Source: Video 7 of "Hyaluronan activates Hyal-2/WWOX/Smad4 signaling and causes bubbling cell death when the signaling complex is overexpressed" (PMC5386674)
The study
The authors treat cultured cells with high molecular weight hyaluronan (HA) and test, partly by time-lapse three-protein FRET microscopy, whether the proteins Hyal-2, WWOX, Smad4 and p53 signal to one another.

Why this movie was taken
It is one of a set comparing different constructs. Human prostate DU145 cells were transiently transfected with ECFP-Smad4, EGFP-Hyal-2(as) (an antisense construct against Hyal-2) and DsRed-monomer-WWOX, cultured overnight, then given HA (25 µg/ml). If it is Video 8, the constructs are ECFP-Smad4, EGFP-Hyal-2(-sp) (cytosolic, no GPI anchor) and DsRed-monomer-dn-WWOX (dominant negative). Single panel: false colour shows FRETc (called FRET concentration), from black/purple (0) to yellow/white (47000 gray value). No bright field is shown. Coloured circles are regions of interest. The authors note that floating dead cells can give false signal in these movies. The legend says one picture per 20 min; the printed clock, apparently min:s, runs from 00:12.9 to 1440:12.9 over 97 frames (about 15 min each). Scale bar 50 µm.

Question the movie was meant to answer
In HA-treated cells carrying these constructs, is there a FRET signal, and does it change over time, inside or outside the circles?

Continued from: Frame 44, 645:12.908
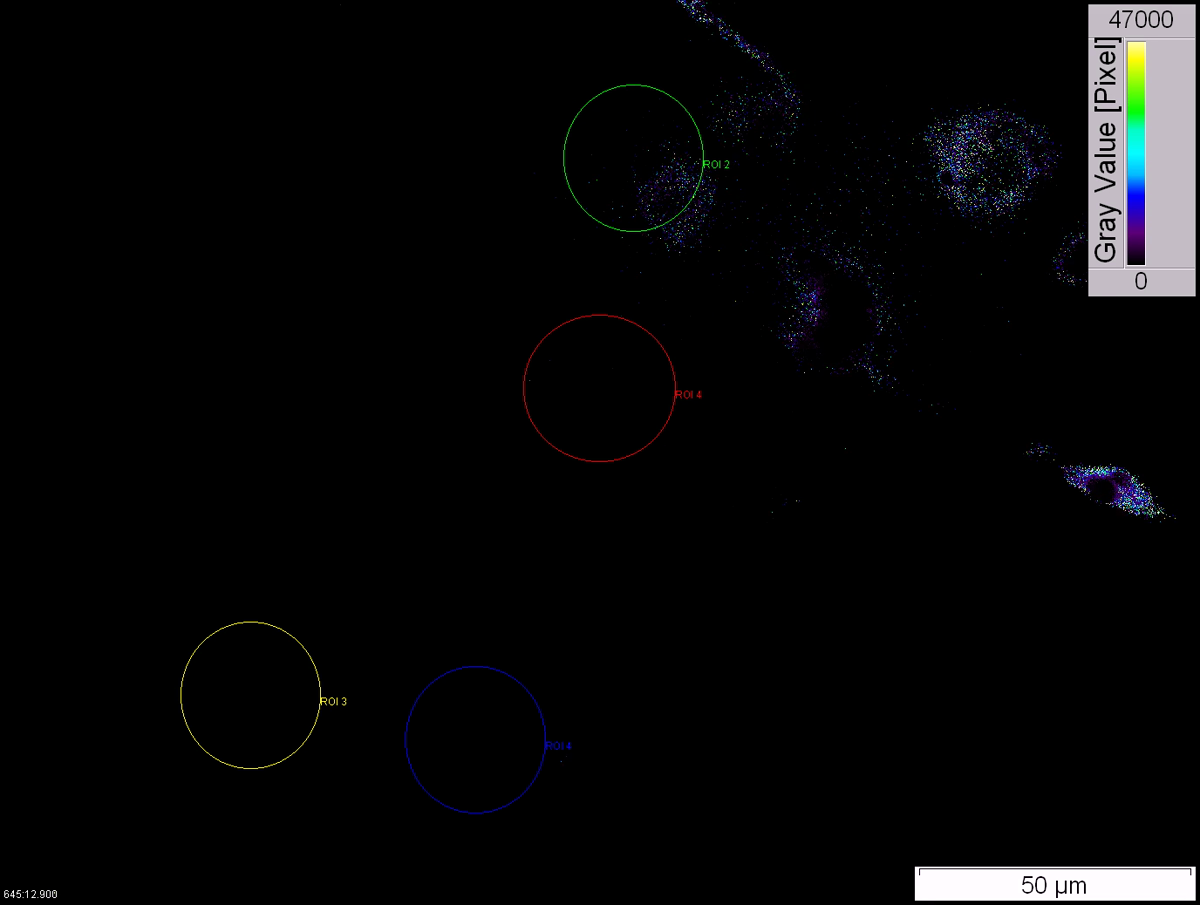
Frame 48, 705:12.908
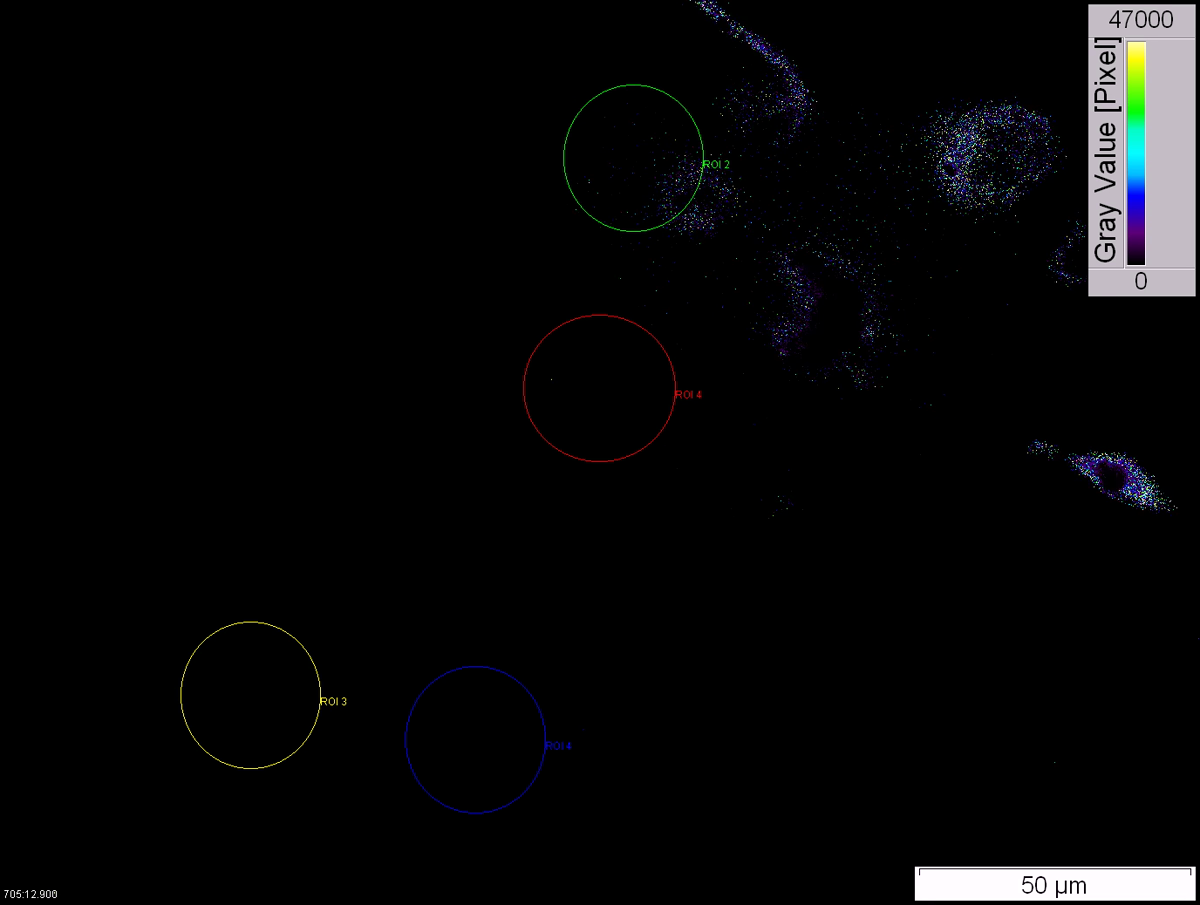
The rounded cell is becoming lopsided, with its tagged proteins crowded into the cytoplasm facing its neighbours and a clearer oval gap, about 10–12 µm across, opposite them. The gap is probably an off-centre nucleus, as its size and sharper boundary restore some of the confidence I had lost in that reading. FRETc is strongest in the thick-looking cap, so piled-up constructs explain it as readily as closer tags, and Smad4/WWOX delivery to the nucleus remains unsupported.

The ROI 2 cell moves about 4 µm back out of its circle, and the curved edge beyond it shifts 2–3 µm the same way while the central cell does not follow. They are therefore motile, and a fall measured in ROI 2 would partly be migration. The elongated cell creeps 2–3 µm and keeps its signal around a rounder, probably nuclear gap.

Signal dims and then recovers across several cells together, again favouring focus or detection over an HA response. The other regions have no cell-sized signal.

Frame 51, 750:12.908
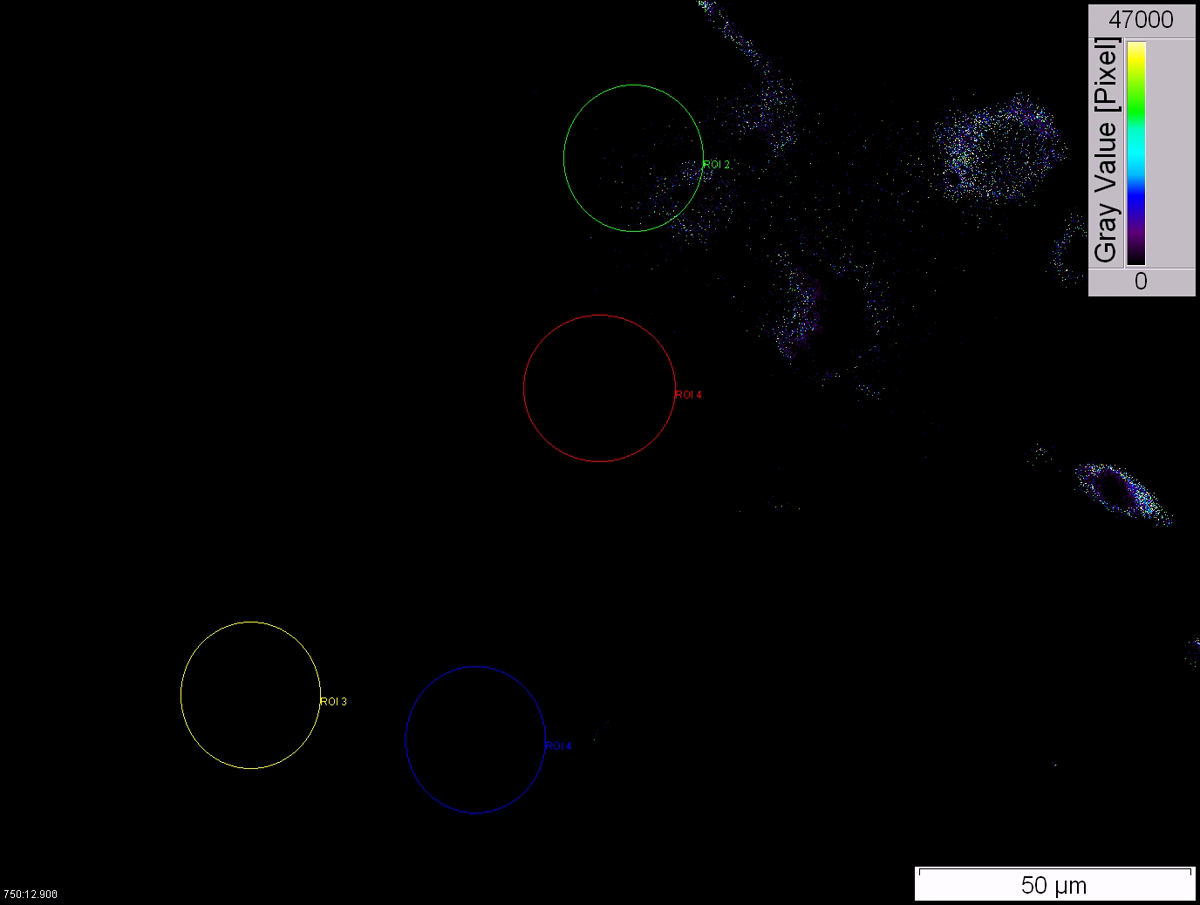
The rounded cell appears to be reshaping its edge. Within about 15 minutes it pushes out a corner on the side away from ROI 2, and by the end its outline is more angular and low-value FRETc lines this corner. This probably reflects cytoplasm moving into a spreading edge and supports a living cell. The cap thins as scattered pixels blur the gap, so the sharp boundary I relied on did not last. A roughly 3 µm gap persists within the cap, possibly a vacuole.

The curved edge beyond ROI 2 moves 3–4 µm toward the circle and loosens into a diffuse patch, probably as its thin rim retracts or spreads. The elongated cell drifts about 2 µm further, its detached patch fading, with strongest signal along one edge and at the front.

The central cell's gap stays dark, again without evidence of nuclear delivery. ROI 2 gains nothing clear, and the other regions stay empty after 12.5 hours of HA. A patch at the field's edge may be an arriving cell.

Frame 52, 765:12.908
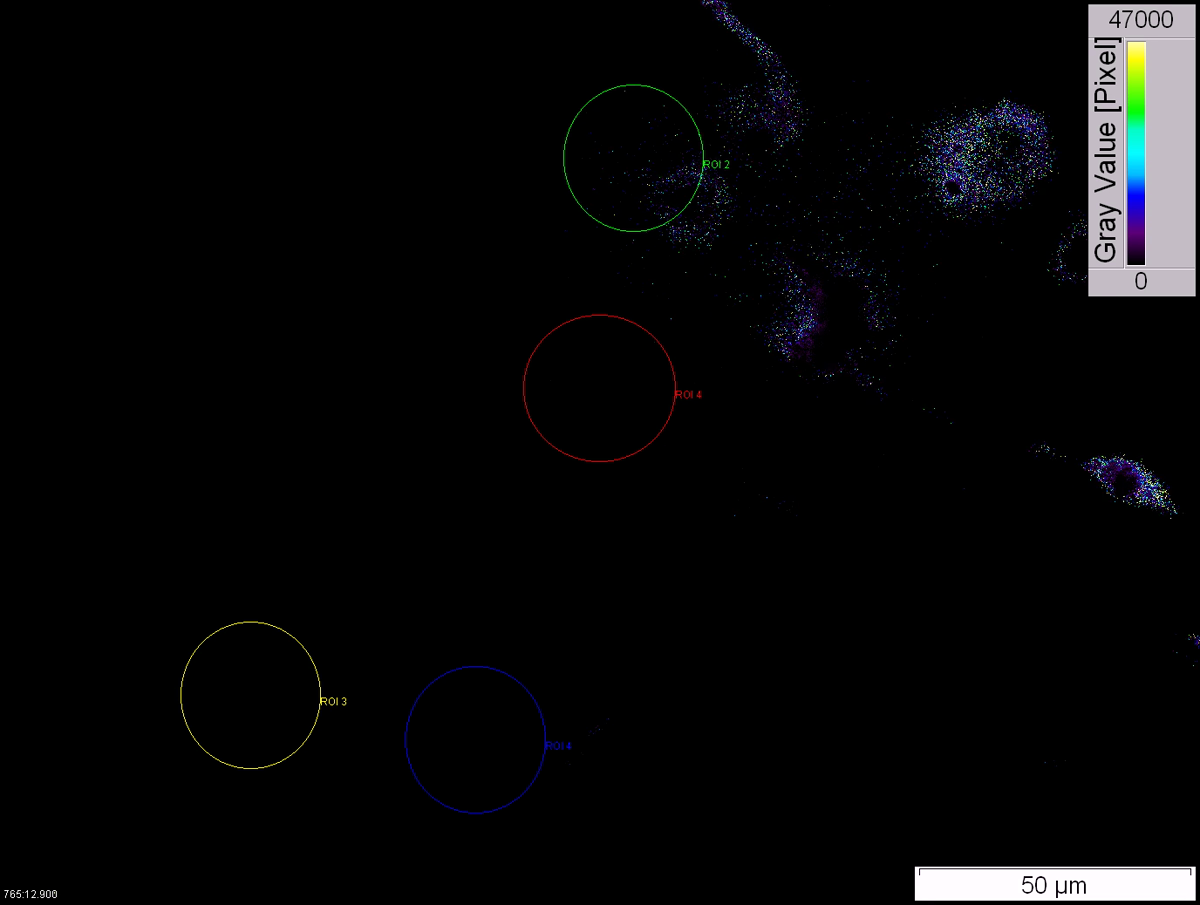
The transfected cells remain motile, but their FRETc again rises in several places at once. The rounded cell shifts about 2 µm toward its neighbours and its cap becomes denser. The angular corner I took for a spreading edge has smoothed out, so that protrusion was brief at best. The roughly 3 µm hole in the cap is now sharply outlined, which strengthens the vacuole reading, while scattered pixels shrink the larger gap and leave its nuclear identity uncertain.

The elongated cell creeps 1–2 µm away from its trailing patch, and low values narrow its central gap. A few pixels reappear between patch and body, consistent with a link thinned below detection. Fainter ones line up toward the central cell, possibly a retraction fibre.

The process beyond ROI 2 also looks more continuous, so focus or detection probably contributes to the shared gain. The central cell's gap stays dark and the other regions empty, without evidence of nuclear Smad4/WWOX delivery.

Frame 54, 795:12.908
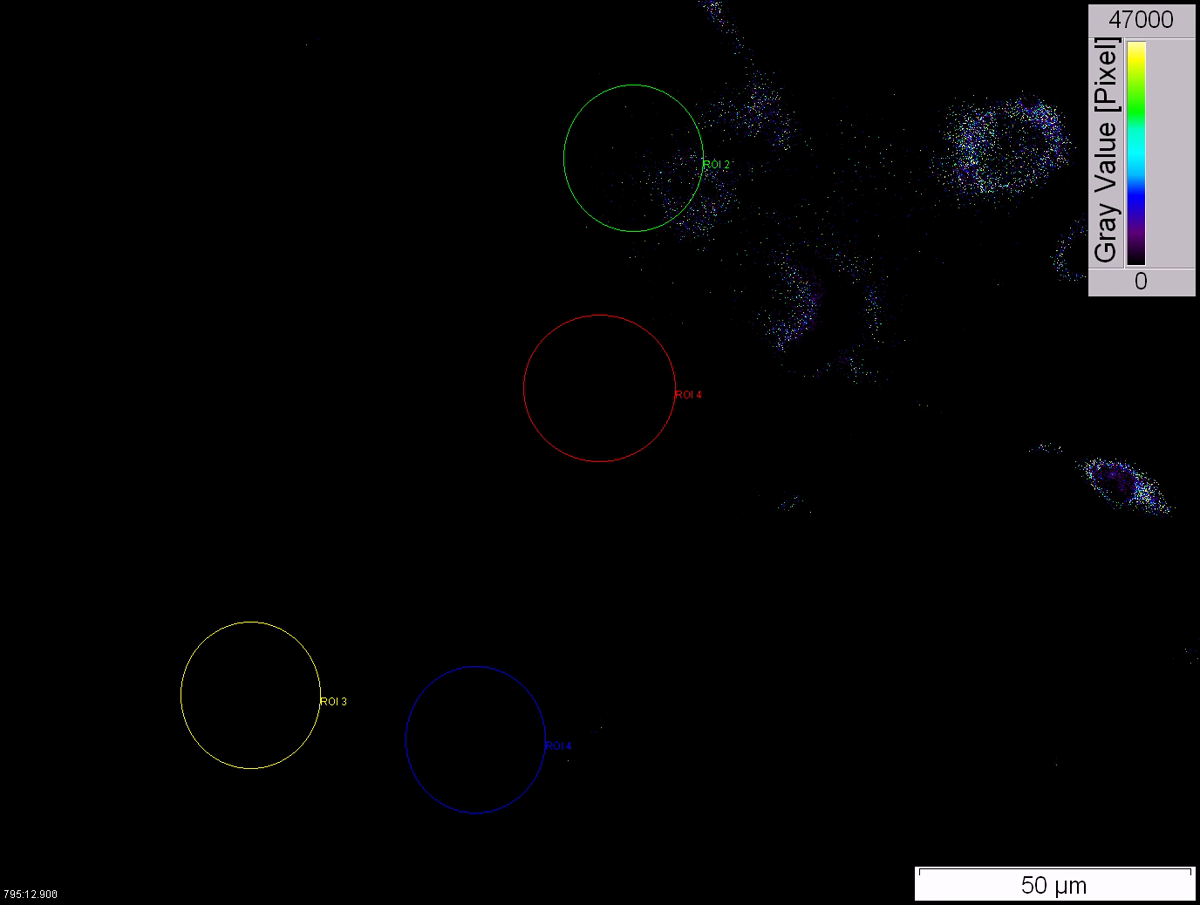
The rounded cell is redistributing its tagged proteins from the cap into a ring. Its far edge advances about 2–3 µm away from its neighbours, and by the end FRETc is dense along that edge and thinner in the cap, around a clearer 10 µm gap. Probably cytoplasm flows around an off-centre nucleus as a living cell shifts, though refocusing could do the same. The small hole in the cap blurs and then disappears, so my vacuole reading was too firm.

The central cell's crescent and the process beyond ROI 2 lose the signal they had just gained, again favouring detection or focus. The curved edge there moves 2–3 µm toward the circle as its link to the process thins. The elongated cell slips back about 1 µm, and low values spread into its dark gap; overlying cytoplasm explains this as well as nuclear entry.

The patch I suggested might be an arriving cell nearly vanishes. ROI 2 dips and recovers, and the other regions stay empty. The detectable cells stay far above their level of the first three hours, but a rise shared by all of them cannot be assigned to HA.

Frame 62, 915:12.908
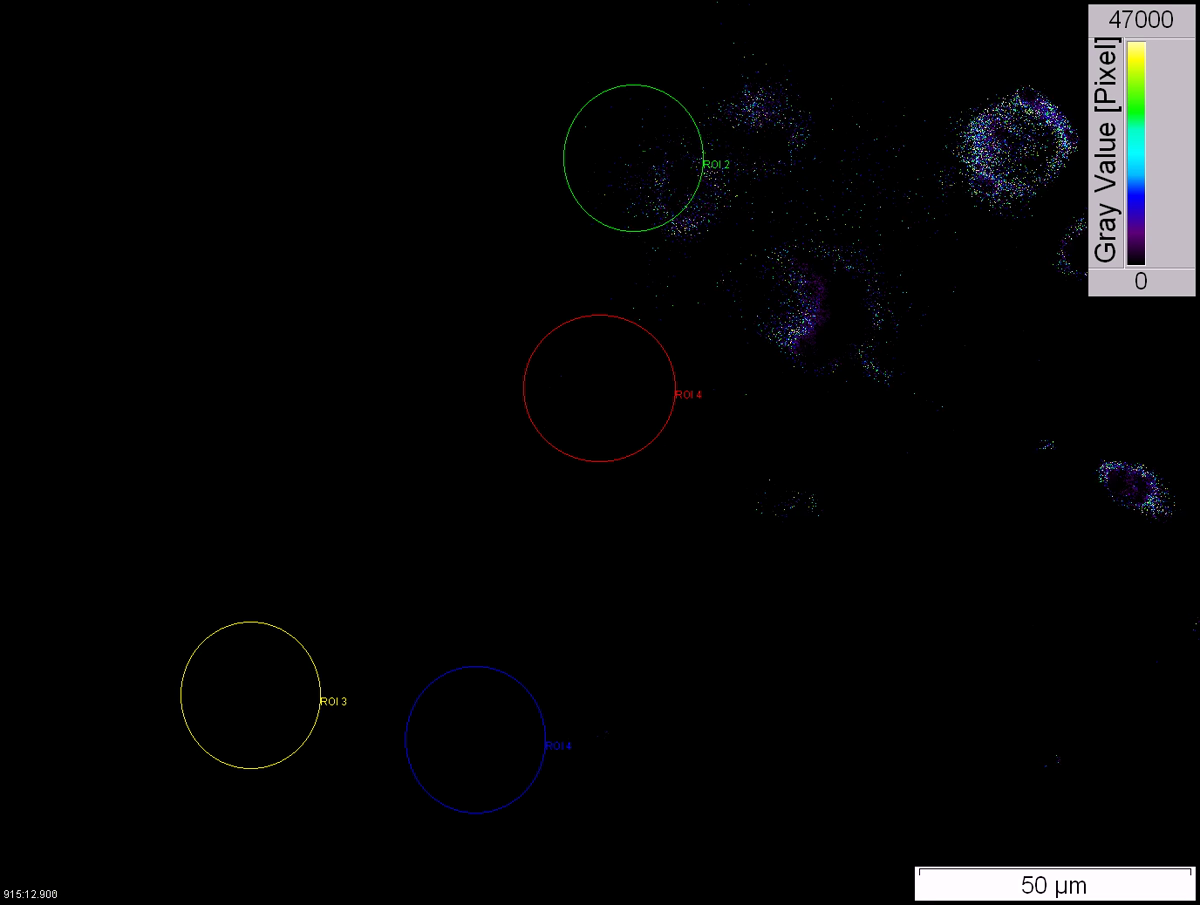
The cells beyond ROI 2 and at the elongated cell appear to be withdrawing extensions. The long process beyond ROI 2 falls below detection between 15 and 45 minutes into the interval and does not return, unlike its earlier flickers, so retraction or lasting thinning is now likelier than focus alone. The parent cell's signal forms an arc around a dim, probably nuclear area.

The elongated cell pulls its rear in about 2–3 µm while its front barely advances, becoming shorter and blunter. Its FRETc thins, most at the pointed front, and no longer dominates the field. Lost cytoplasmic thickness or looser tag pairing could explain this.

The rounded cell briefly bulges toward its neighbours, then becomes a rounder ring about 20 µm wide, shifted roughly 2 µm away from them. This fits rounding by cortical tension, but viability remains unproven.

The ROI 2 cell spreads or moves a few micrometres back into its circle, so a rise measured there need not mean pairing. The central gap stays dark, and the other regions stay empty, giving no sign of HA-induced nuclear delivery.

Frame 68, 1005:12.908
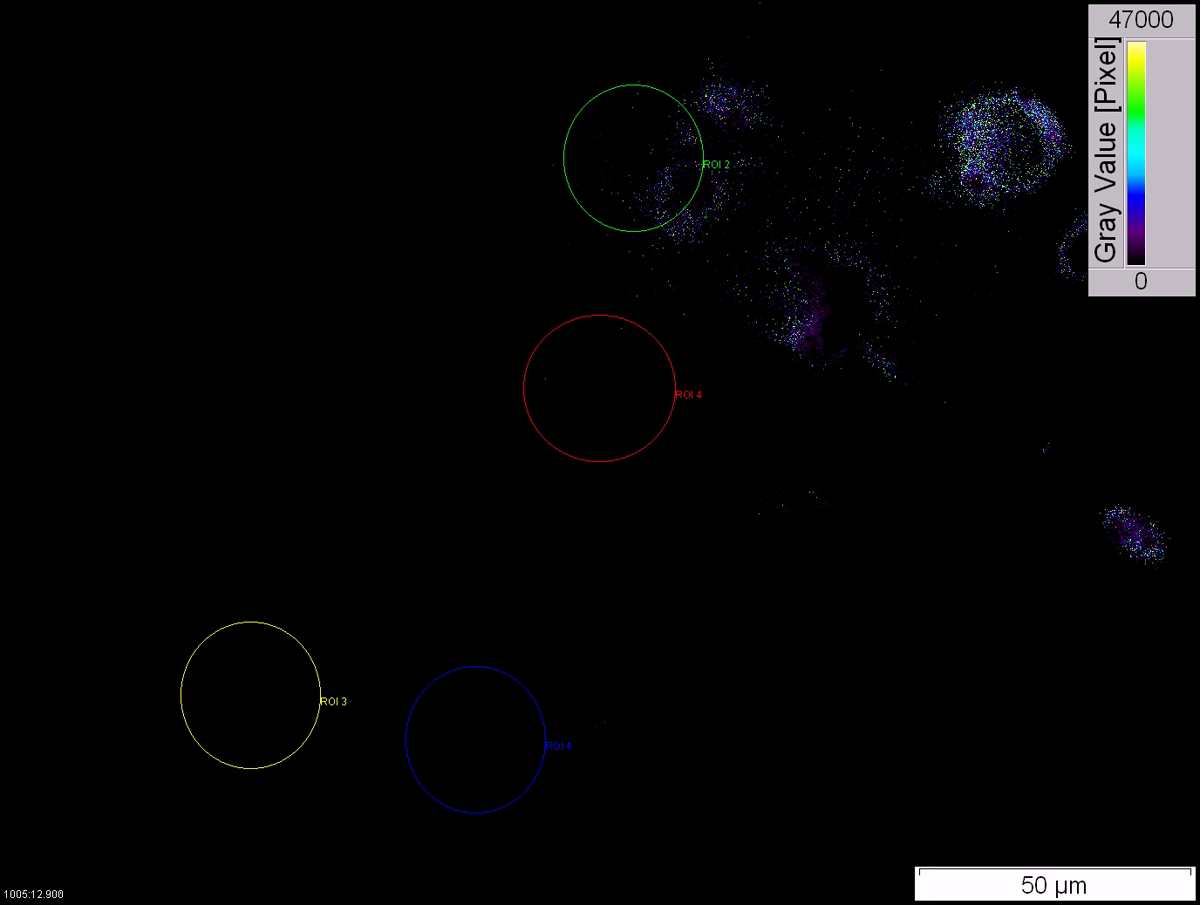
The elongated cell slips suddenly, probably after losing an attachment. It stays nearly in place for 75 minutes, then shifts about 8 µm within the last 15, much faster than its earlier creep, while the central cell stays put. Its trailing patch dims a little further but keeps its place, so it is no longer carried with the body and is probably a left-behind remnant or part of another cell. An adhesion elsewhere may have let go, but passive sliding of a loosely attached or dying cell is equally possible, which makes my crawling interpretation less certain. Scattered low FRETc replaces the clearer gap seen just before the slip, so a turn or tilt is likelier than nuclear delivery.

The rounded cell reverses its ring: from about the middle of the interval, tagged proteins pile up again toward its neighbours, and a sharp, roughly 10 µm gap reopens opposite. This recurring polarity supports an off-centre nucleus, with thick cytoplasm explaining the cap as well as pairing.

The cell beyond ROI 2 moves 5–6 µm, and its withdrawn process does not return. The central gap stays dark and ROI 2 weak; the other regions have no cell-sized signal, and no nucleus-sized accumulation appears.

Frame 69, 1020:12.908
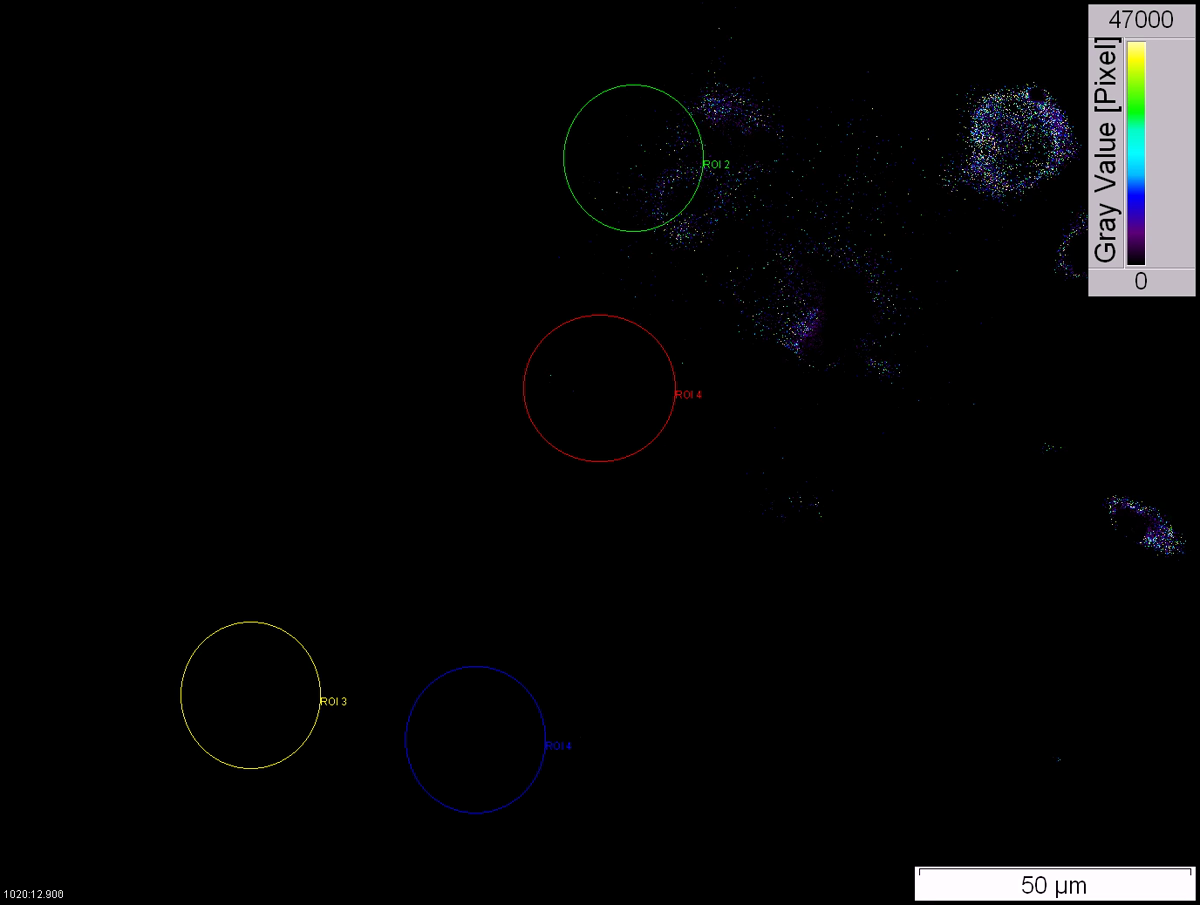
The elongated cell stretches out again after its slip, probably because it still has a working grip on the substrate. Its far end extends about 3 µm while the rear moves less, so the cell goes from roughly 15 to 18 µm long. This fits a live, shape-changing cell better than passive sliding, although a turning or loosely attached cell is not excluded. A dark gap reopens along one side, with FRETc crowded at the far end. The filling seen just after the slip was therefore transient, supporting a tilt rather than nuclear delivery.

The rounded cell loses its lopsidedness just as quickly. The edge facing its neighbours draws back about 3 µm, the cap thins into a more even ring, and scattered pixels blur the gap, so cytoplasm or the whole cell has probably shifted again.

The central cell's low-value crescent shrinks, but its gap stays dark. ROI 2 shows no clear gain and the other regions stay empty. At 17 hours the detectable cells still carry more FRETc than in the first three hours, without any of it concentrating in a nucleus-sized gap.

